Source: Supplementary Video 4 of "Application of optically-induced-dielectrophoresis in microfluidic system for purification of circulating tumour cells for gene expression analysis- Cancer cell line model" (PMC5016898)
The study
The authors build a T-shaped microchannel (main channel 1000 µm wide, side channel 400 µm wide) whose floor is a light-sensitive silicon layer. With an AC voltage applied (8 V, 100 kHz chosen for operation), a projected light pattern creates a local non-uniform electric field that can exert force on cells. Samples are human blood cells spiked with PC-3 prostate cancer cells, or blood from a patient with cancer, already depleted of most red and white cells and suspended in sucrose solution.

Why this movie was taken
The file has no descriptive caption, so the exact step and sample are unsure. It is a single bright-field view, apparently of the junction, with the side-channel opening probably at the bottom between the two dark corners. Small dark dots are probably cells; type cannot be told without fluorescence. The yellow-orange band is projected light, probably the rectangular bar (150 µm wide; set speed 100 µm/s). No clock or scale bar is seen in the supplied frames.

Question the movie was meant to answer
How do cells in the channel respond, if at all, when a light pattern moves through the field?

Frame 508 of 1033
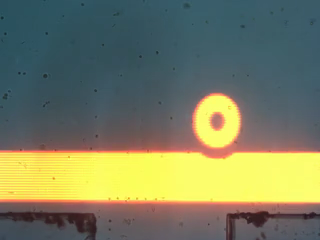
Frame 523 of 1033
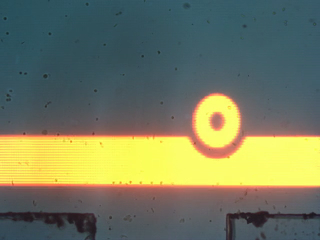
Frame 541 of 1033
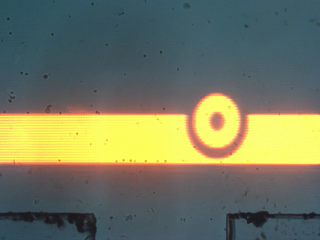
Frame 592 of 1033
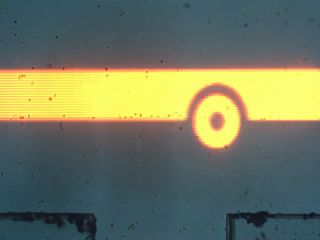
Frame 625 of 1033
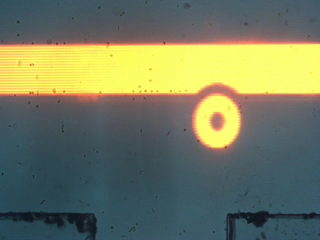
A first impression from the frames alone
Two large nucleated cells pass in opposite directions at the same light edge. The dark ringed cell runs about 50 µm into the light in under ten frames, while a pale cell of similar class keeps leading the front the other way. Both took up the nuclear stain and neither carried a surface label. One local force law or one flow at one height cannot move both. Intact cells in sucrose at this frequency are generally attracted, and leaky ones can be repelled or unresponsive, so the bar may be sorting by membrane integrity. Circulating flow at two heights is the main rival.

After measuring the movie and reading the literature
Moving light pulls one cell, pushes its neighbour
At the edge of one moving bar of light a dark cell is drawn in and towed while a paler cell of similar size is pushed ahead, matching the opposite response of live and dead cells that the authors describe and built into their method, although no test of life or death was made on these two cells.

What the movie cannot show comes first: there is no viability dye, no height tracking, no frequency sweep and no voltage-off control, so the cause of the opposite motion is untested here.

The observation itself is right, for one pair of cells in one movie. In this patient sample (supplement legend) a dark ringed cell lies still until the front of the bar is about 45 µm away. It then runs about 50 µm into the light in eight frames. A paler cell of similar size keeps 3-5 px ahead of the same front, at -0.923 px per frame against -0.922 for the front, from about frame 447 to 665. They pass within a few pixels at frames 567-571. Both carry the nuclear stain. Neither has a clear surface label, but the red channel is weak in this movie.

Following them beyond the window is informative. The dark cell rests inside the bar until the rear edge arrives at about frame 610 and is then towed. Capture and towing look like attraction; riding ahead looks like repulsion. Other particles do both: 4 persistent leaders including the pale cell, and 18 tracks that shift toward the light before contact. Yet 8 tracks reach the edge without such a shift, so this is not a clean two-way split, and the automatic count missed the dark cell itself. Video 1 also has leaders and entrants, but no such pair.

The paper already gives the explanation. It says live cells are pulled and dead cells pushed under the same conditions because of membrane integrity, plots both in Figure 4, and chose 100 µm/s so that both kinds are swept together. With that speed as the clock, the dark cell entered at about 240 µm/s, near the reported 250 ± 35 for live leukocytes, and the pale cell moved below the 116 limit for dead ones. This is inference, because the movie has no clock.

So the proposed membrane sorting is probably right (about 65%) but not new. Results against it, or limiting it: three of the four leaders are small and dark, a large dark cell leads in Video 1 at 42-60 µm, and integrated nuclear stain is similar in the two cells. A flow roll with cells at two heights, or a cell-type difference, stays possible. In another device live monocytes change sign at 150 kHz and dead ones respond weakly. What is left is one clear visible example of a behaviour the authors state, measured and used.

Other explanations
1. Flow roll travelling with the bar, cells at two heights (about 15%, no z data, not excluded). For: stand-off distances differ widely (9-15 µm for the pale cell, 42-60 µm for the Video 1 cell), and some particles are neither pulled nor pushed. Against: the dark cell rests inside the bar and is then towed at the rear edge; voltage-squared scaling of both responses does not separate force from flow.
2. Cell type or size shifting the sign, not viability (about 15%). For: neither cell has a clear label; small and large particles both lead. Against: intact nucleated cells at 100 kHz in 3.4 µS/cm sucrose are expected to be attracted (established knowledge), and the source reports that for leukocytes and PC-3.
3. Collision or cell-cell repulsion (under 3%). The dark cell starts its run as the pale cell closes in, but other particles move in without a pale neighbour and the pale cell's gap recovers.
4. Tracking or compression artefact (under 2%). Raw crops show both cells; each is followed for more than 100 frames. Duplicate frames affect only momentary speeds.

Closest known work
PMC5016898 (the source, opened) is the nearest: same device, settings and explanation. What is left as new is only a single visible example of two large cells passing each other, without a viability test.
PMC5713632 (opened, passages): live and dead U937 monocytes on carbon electrodes; live cells cross over at 150 kHz, dead cells show very weak negative or no response. Same principle, different device; its live cells would not be attracted at 100 kHz, which is a caution here.
PMC6266761 (opened, passages): same group, unlabelled CD45neg/EpCAMneg cells by ODEP; cites a 2014 ODEP live and dead cell separation paper that I could not open.
PMC10669672 (opened, passages): mentions ODEP separation of dead and living cells as known.
PMC7438881, PMC10745986: titles and abstract openings only.

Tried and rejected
Splices and duplicates: many duplicate frames, one cut near 223, none seen inside 541-592.
Step statistics as a population count: rejected, because the near-edge steps come largely from about 4 persistent leaders and may include edge roughness.
Pale or dark as a viability sign: rejected.
Hoechst brightness as a viability sign: unusable, one cell saturated and integrated signals similar.
CD45 state of the large dark Video 1 cell: its spot is fused with neighbours, unassigned.
Search for light-driven flow in such devices: nothing close.

